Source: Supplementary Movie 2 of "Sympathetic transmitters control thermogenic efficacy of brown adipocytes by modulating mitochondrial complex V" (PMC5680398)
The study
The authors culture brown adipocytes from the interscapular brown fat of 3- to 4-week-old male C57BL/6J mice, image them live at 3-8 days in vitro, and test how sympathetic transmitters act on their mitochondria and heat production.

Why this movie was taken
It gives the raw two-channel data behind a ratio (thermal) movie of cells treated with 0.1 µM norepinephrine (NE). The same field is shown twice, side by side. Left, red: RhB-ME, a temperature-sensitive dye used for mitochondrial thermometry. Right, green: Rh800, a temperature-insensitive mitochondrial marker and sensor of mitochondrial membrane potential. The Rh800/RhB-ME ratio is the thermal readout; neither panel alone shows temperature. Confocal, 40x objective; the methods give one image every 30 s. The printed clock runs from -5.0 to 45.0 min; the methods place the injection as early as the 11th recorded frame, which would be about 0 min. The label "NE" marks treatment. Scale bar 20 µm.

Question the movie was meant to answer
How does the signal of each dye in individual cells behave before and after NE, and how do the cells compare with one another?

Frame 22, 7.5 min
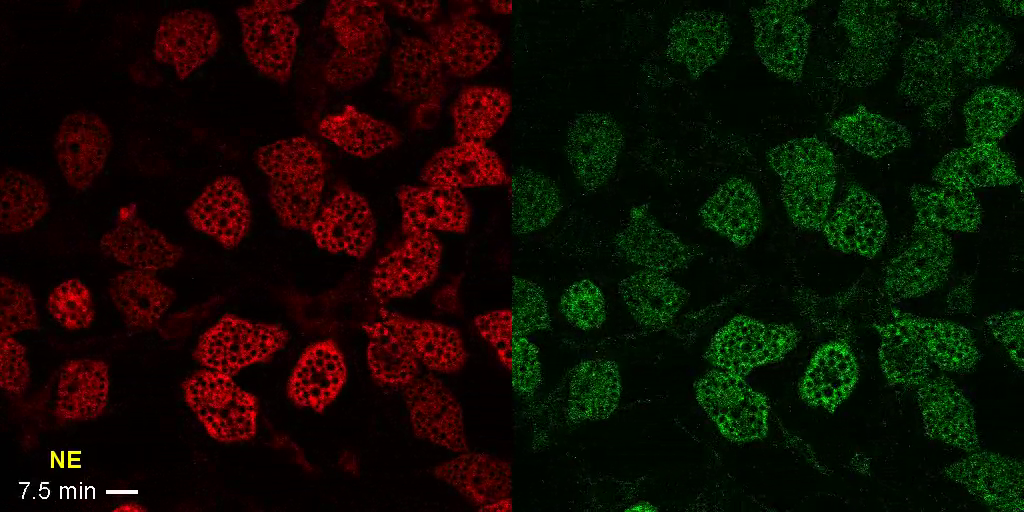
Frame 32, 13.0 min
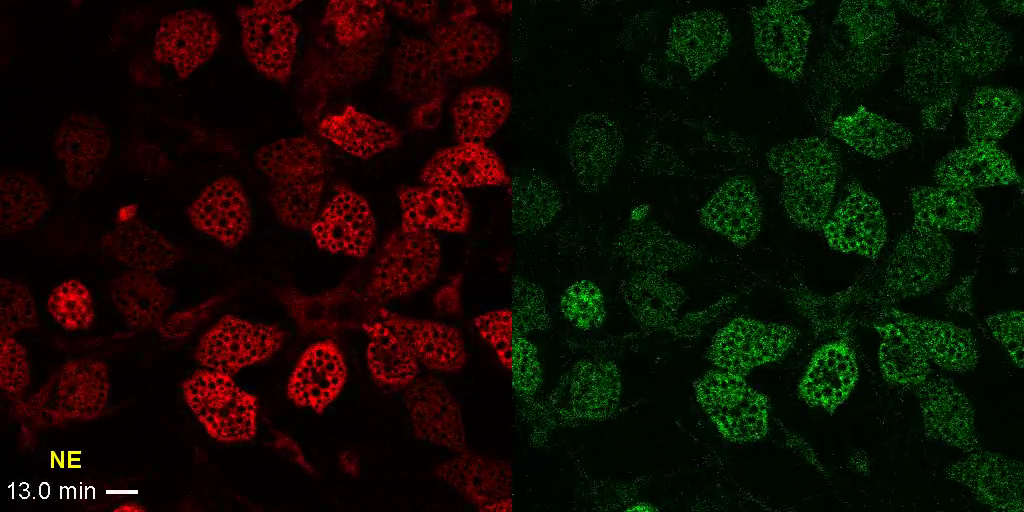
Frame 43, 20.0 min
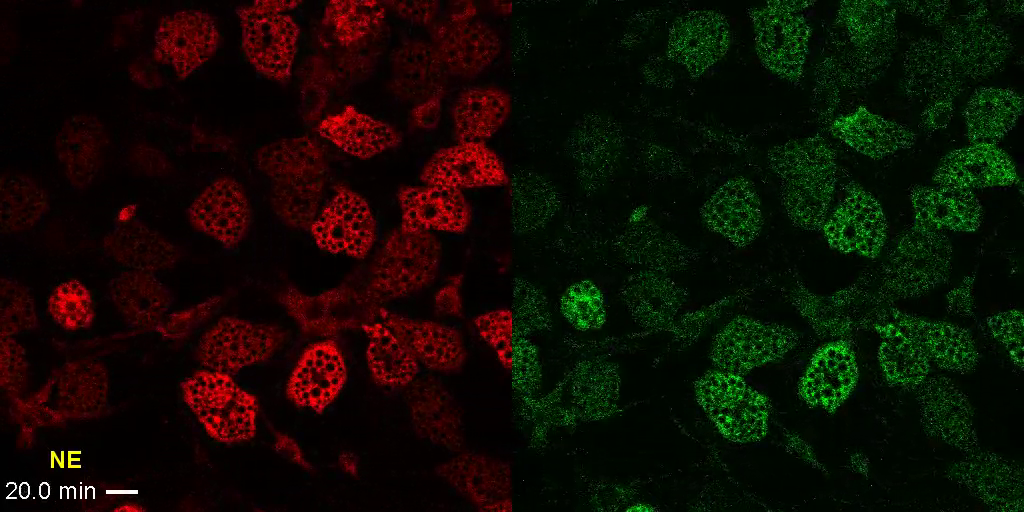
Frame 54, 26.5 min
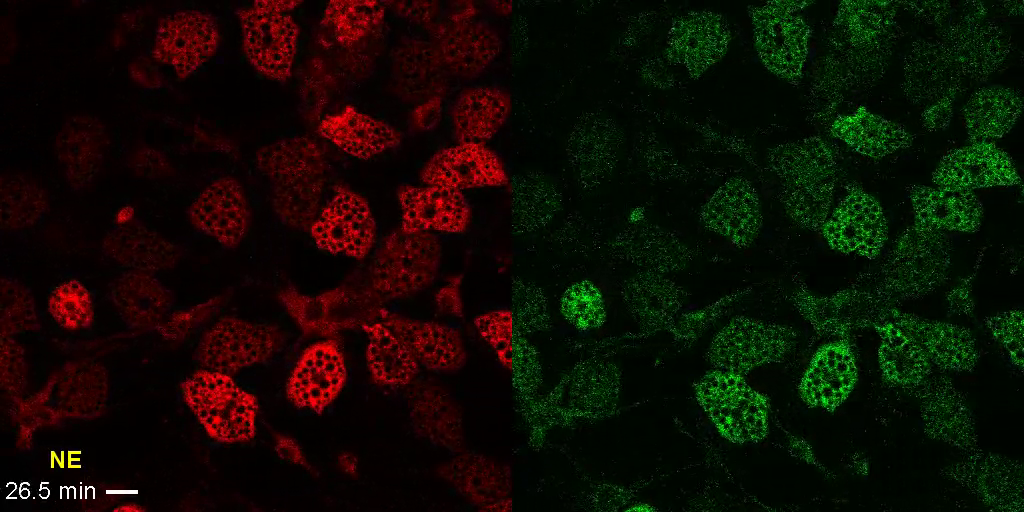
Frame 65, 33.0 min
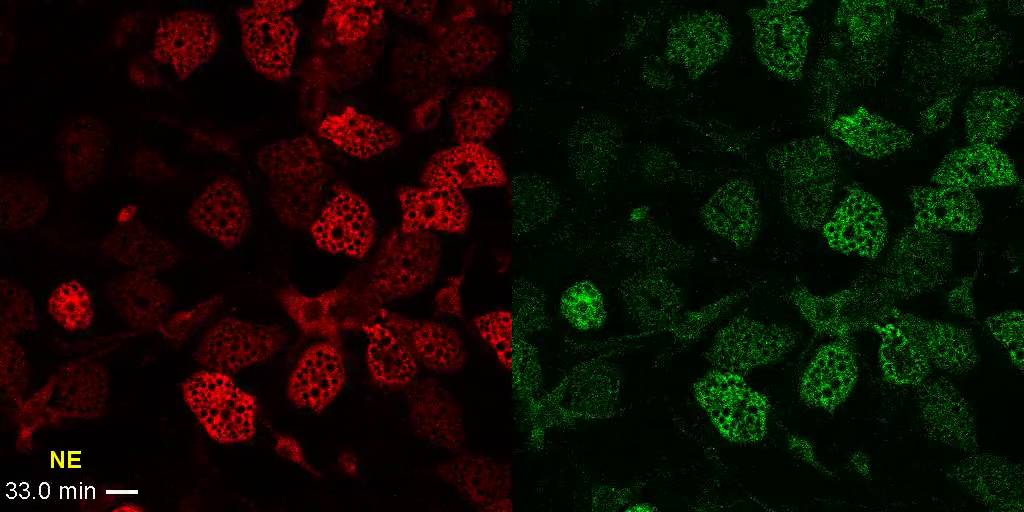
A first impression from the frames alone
A third of adipocytes move the opposite way and gain both mitochondrial dyes for 45 min. Seen: ten of 31 measured adipocytes never fade and end about 1.4-2 times brighter in both dyes, some touching cells that lose most of their signal. Cooling alone would not raise Rh800, which is temperature-insensitive. Inference: sustained hyperpolarisation (more substrate with UCP1 closed, or reverse complex V), or ongoing uptake of dye from the medium or released by neighbours. Since two bright cells later switched, this may be a long pre-switch state and not a fixed cell type.

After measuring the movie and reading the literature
Known split in brown fat cells, confirmed
After norepinephrine about a third of the brown fat cells in this field steadily gain both mitochondrial dyes while their neighbours lose them, and this split is the central, already published result of the paper the movie comes from.

Brown adipocytes given norepinephrine are expected to lose mitochondrial potential as UCP1 opens. In this field 17 of 32 measured adipocyte regions do end dimmer in both dyes, but 12 of 32 end more than 1.3 times brighter, a count stable for thresholds from 1.15 to 1.3. The spindle cell reaches 1.94 in red and 2.14 in green; cell X rises to 1.5-1.6 while the cell touching it falls to 0.76. Baselines are flat, drift is about 1.5 pixels, and focus does not explain the split, except possibly in C1. Movie 4, with added ATP, has 3 such cells of 33. The observation is real.

The cause is not testable in the pixels: there is no vehicle, wash-out or uncoupler. Sustained hyperpolarisation fits best. Both cationic dyes move together (rho 0.98), and the thermal ratio stays near 1.02 in bright cells when it is 1.12 in fading ones. Cooling would not raise Rh800. Dye transfer is the serious rival. Stromal cells gain up to 5.6 times in red, one speeds up when a neighbour empties (z=2.9), and the losses of fading regions nearly match the gains of bright ones. Against it, bright cells climb before most neighbours fade and their slope hardly changes afterwards. My test for transfer into cell X was insensitive, so a contribution to the late gain is quite possible.

None of this is new. The source paper's first result is that norepinephrine yields depolarised and hyperpolarised populations, citing this movie. Figure 1a is this field, with arrows on the spindle cell; Figure 1d plots 150 traces. UCP1 and p-HSL staining, pH and oligomycin were done, and the authors infer that complex V runs in reverse. The same group repeats the split with a beta3 agonist; independent IF1 work supports reverse complex V; incomplete depolarisation was described earlier.

What remains is a remark on timing. In this field 31 of 32 regions brighten first in both dyes, and fading starts after 3 to 28 min, with another cell turning at 42. Cell Y, marked hyperpolarised in Figure 1a, later fades and its ratio rises to 1.17. The populations may partly be one sequence. But 11 of 32 never fade, stromal cells share the uniform early step, and only 12 of 33 Movie 4 cells show it in red. The first reader had already suggested this, and it stays unproven.

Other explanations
1. Dye released by fading neighbours, or continuing uptake. FOR: stromal cells gain 2-5x (a near-unlabelled one much more), red onset 2.7-5.1 min, about when fading starts; summed loss of fading ROIs (-253) nearly equals summed gain of bright ones (+266); stromal st1 speeds up when nearby Y empties (z=2.9 against six distant bright cells; one of several tests). AGAINST as main cause: bright cells rise before most cells fade and their median red slope barely changes (0.023, 0.032, 0.029 per min over 1-4, 4-7, 7-12 min); cell X shows no jump at Y's switch (z=-1.7). But the positive control shows that this X test detects only transfer of about 40% of Y's loss per unit area, so it is weak. Distance test rho 0.37, p=0.26, n=11, inconclusive. Sole cause 15%; contribution to late gain 55%.
2. Plasma-membrane potential. Not testable; 10% as main cause.
3. Optical or injection artefact. Cannot send touching cells opposite ways; <3% for the split. About 25% for the uniform early 12% step.
4. Cooling: would not raise Rh800; <2%.
5. UCP1-negative or fixed non-responders: against, Fig S2 and the late switches of Y and K; at most 5%.

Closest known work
Nearest: PMC5680398 (source; opened, read through): same field, same cells, same finding, with a tested mechanism. Left as new: nothing about the split; only the timing remark under novel_case.
PMC9449420 (opened, passages): same group, two MMP populations again with CL316,243; differs in dye (TMRM) and agonist.
PMC5719795 (opened, passages): same dyes and cells, low NE efficacy; passages read do not describe hyperpolarised cells.
PMC3983686 (opened, passages): heterogeneous response to suboptimal NE, some cells not depolarising; initial depolarisation at 3.6 min with NE+palmitate; no sustained brightening in the passages read.
PMC11535227 (opened, passages): IF1 limits reverse ATP synthase, which helps sustain potential in NE-stimulated brown adipocytes; population data, and NE abolishes the oligomycin effect on potential there.
PMC5431191 (found, not opened): single-cell thermogenesis with another dye.

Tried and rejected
Watershed segmentation merged touching cells of opposite fate; replaced by circular ROIs. Drift, duplicates, saturation, baseline trend, focus/texture and area do not explain the split; C1 changes texture and is partly suspect. Neighbour-transfer tests (distance, slope breaks at W, Y, K) found nothing significant for adipocytes, but the later positive control showed low sensitivity (about 40% of Y's loss), so transfer is not excluded; st1 is evidence for it into stroma. Final Rh800 is not predicted by baseline red, baseline green or the early rise; baseline G/R does (rho -0.48, p=0.006, one of four tests, uncorrected), not claimed. A universal early rise was tested in Movie 4 and failed in red (12 of 33). Two print labels or groupings were off: a check prints 1.03 but tests 1.08.

